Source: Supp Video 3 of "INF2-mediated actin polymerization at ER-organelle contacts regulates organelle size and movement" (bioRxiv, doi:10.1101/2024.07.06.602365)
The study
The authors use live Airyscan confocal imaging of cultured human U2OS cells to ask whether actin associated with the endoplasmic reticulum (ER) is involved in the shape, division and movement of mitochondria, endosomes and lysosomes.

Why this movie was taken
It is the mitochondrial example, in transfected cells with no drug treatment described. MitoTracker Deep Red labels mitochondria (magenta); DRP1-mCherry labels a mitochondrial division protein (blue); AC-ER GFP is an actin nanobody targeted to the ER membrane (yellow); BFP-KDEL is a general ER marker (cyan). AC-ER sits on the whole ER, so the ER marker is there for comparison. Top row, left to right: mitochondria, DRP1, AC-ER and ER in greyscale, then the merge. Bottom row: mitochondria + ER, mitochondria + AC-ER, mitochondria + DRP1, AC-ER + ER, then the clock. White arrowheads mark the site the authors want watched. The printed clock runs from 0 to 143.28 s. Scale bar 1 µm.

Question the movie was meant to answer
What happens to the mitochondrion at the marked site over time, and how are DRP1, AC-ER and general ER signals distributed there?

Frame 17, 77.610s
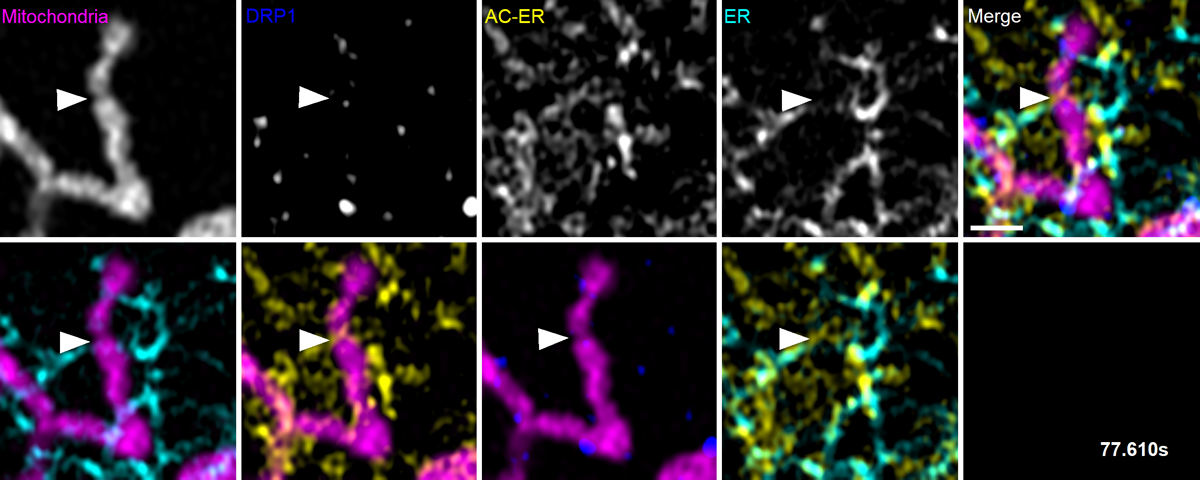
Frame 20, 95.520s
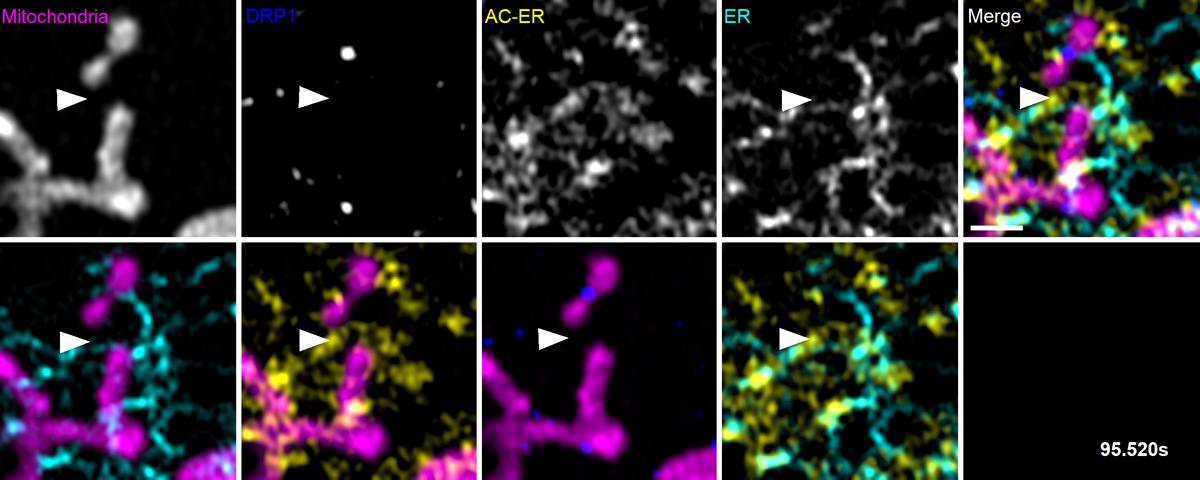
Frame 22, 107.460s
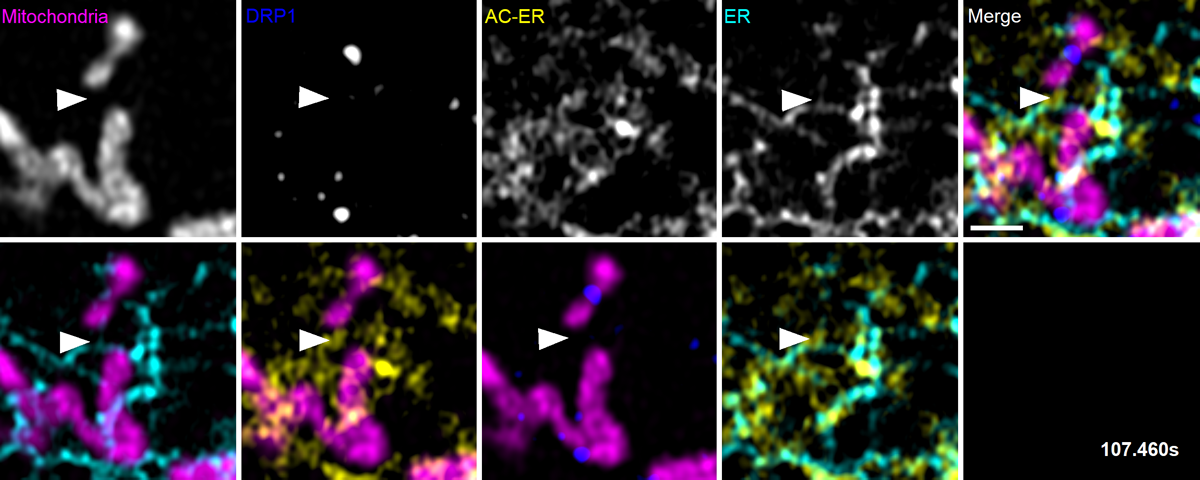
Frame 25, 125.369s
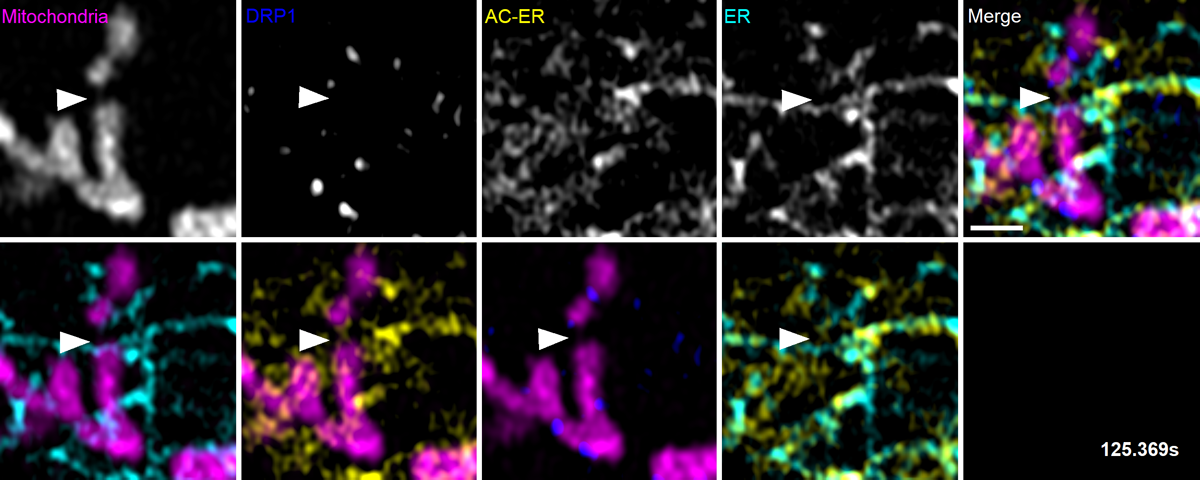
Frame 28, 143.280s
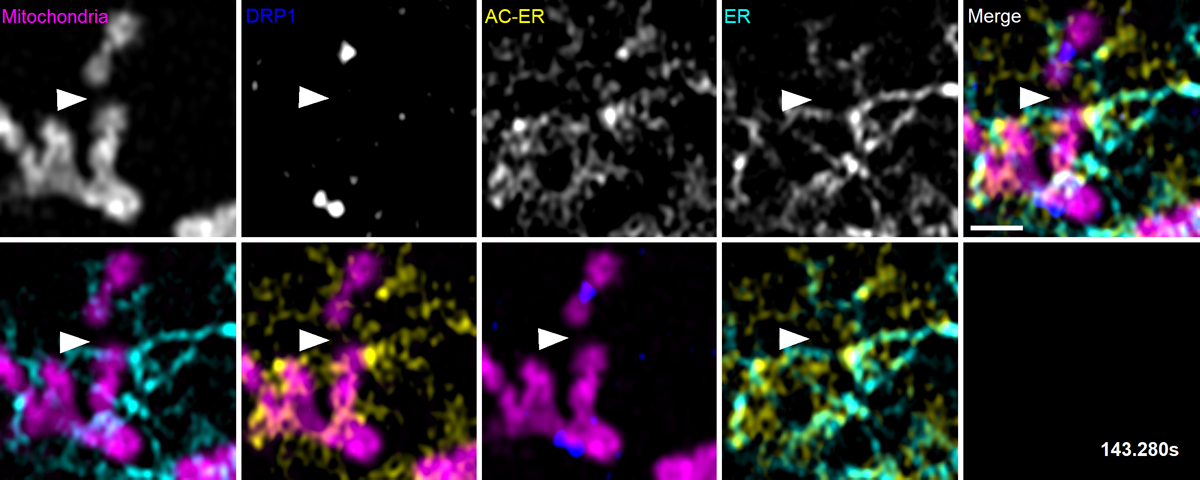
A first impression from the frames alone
After division, AC-ER moves from the cut end out along one ER tubule and then retracts. Frames: an AC-ER patch flares on ER beside the new basal end at 107-113 s and disperses by 119 s. AC-ER then brightens at the adjacent ER junction and along the outgoing tubule at 125 s, lights most of its length at 131 s, and shrinks back toward the junction by 143 s while the tubule persists. This is the strongest extended AC-ER event in the movie and it follows division. It could be actin polymerising along ER after the cut, a tubule sliding along an actin bundle, or an unrelated flare (inference).

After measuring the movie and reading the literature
Brief actin-probe flare on a nearby ER tubule
In one cell, about 50 seconds after a mitochondrion divides, an actin probe briefly lights up a neighbouring tubule of the endoplasmic reticulum, but travel from the cut end is not shown and fainter streaks of the same length occur beside the same mitochondrion before it divides.

The tests that would tie this flare to division cannot be run: there is one division, in one cell, with no F-actin label. The one comparison available goes against a link. One-micron streaks of AC-ER on ER above a fixed contrast occur in 7 of 14 frames before the cut and 3 of 11 after it.

The brightenings themselves are real. The mitochondrion is continuous at 77.6 s and parted at 83.6 s. At 107-113 s a saturated patch lies against ER to the right of the lower fragment, 0.65-0.91 µm from its tip; at the tip the probe is below the frame average. At 125-131 s a ribbon about 1.1 µm long lies along the upper tubule. In mid-tubule the probe goes 61, 207, 28 over frames 25-27 while the ER marker goes 93, 85, 144. Focus change alone would not do that; a change in tubule calibre or motion between channels might contribute.

The first reader is right that this is the strongest streak. Frame 26 ranks first of 25 unique frames, and the lead grows after dividing by frame brightness (7.58, next 5.81). It also exceeds every frame in the endosome and lysosome movies, though display scaling may differ. That counts against calling it routine. Its length is not unusual: frame 12, before the cut, has a streak of the same size beside the same mitochondrion. Pre-cut streaks could belong to the coming division, so they are imperfect controls.

The path is not established. Near the junction, frames 24-26 allow a short outward step. The far end was already bright, and was so at 84-101 s. The junction shows no matching loss. Later the middle goes dark while signal stays at both ends: fading rather than retraction. Probe images one frame apart correlate only 0.51, so joining patch to ribbon across 6 s steps is a guess.

My reading is a short-lived probe enrichment on a moving ER tubule, without a shown link to division (about 60%). A tubule lying on an actin bundle, or a membrane/lumen mismatch, stays open.

The source describes ER-actin as transient and scores it at fission sites only. Its Supp Fig 1C '84 s' panel is, by visual match, movie frame 23, about 30 s after parting, and shows the patch without comment. The nearest other paper opened, PMC5056443, reports actin assembling around and leaving dividing mitochondria over minutes. What is left as new is one ribbon, seen once. Low interest.

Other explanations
1. Tubule changing calibre or focus, or moving between channels (about 20%). For: ER-box signal rises from 57 to 145 over 113-137 s; a membrane probe and a lumenal marker need not scale together; 60-70 nm offset. Against: mid-tubule AC-ER goes 61, 207, 28 while ER goes 93, 85, 144 in frames 25-27, so focus alone does not explain it. 
2. Tubule lying on an existing actin bundle (about 12%). For: straight, brief ribbon slightly offset from the ER centre (inconclusive). Against: nothing decisive; no F-actin channel. 
3. Division-triggered ER-actin spreading from the new end (about 6%). For: order in time, brightest ridge of the movie, near-bin sequence f24-26. Against: tip below frame average, about 24 s delay to the patch, patch and ribbon not linked, no post-cut excess. 
4. Noise or processing alone (about 2%): the ribbon follows the ER tubule in two successive frames; single patches elsewhere are more noise-prone.

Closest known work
Nearest: PMC11245118 (the source, opened): same probe, cell and event; reports transient AC-ER at fission sites before division. Left as new: one two-frame ribbon on a nearby tubule after division, n=1. PMC5056443 (opened, passages): LifeAct actin assembles on mitochondrial subpopulations for about 3-5 min, promotes fission, then disassembles and reassembles on often neighbouring mitochondria; same in being transient actin around division, differs in scale, probe and location. PMC11431639 (opened, passages): INF2 and F-actin shape tubular ER; in the passages read, no transient ribbons and no division timing. PMC11076292 and PMC4574297: abstracts only. Nine searches gave no paper on post-division spread of ER-actin along a tubule; search is limited to open titles and abstracts.

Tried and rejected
Drift and duplicate frames as causes. Propagation by path tracing: inconclusive; traces before frame 24 are unreliable because the tubule is faint, and distal bins were bright beforehand. Redistribution from the junction: no matching loss. Post-cut excess of ridges: none. Channel offset: inconclusive. ER-masked component size misses the visible f26 ribbon in its top 14, so it was not used; the ridge filter recovers f26 and the visible vertical streaks in f12-13. My earlier statements that the ribbon is only marginally the strongest, and that streaks on ER are routine in the lysosome movie, were too strong and are withdrawn: a check shows a clear normalised lead and only 3 of 13 lysosome frames.

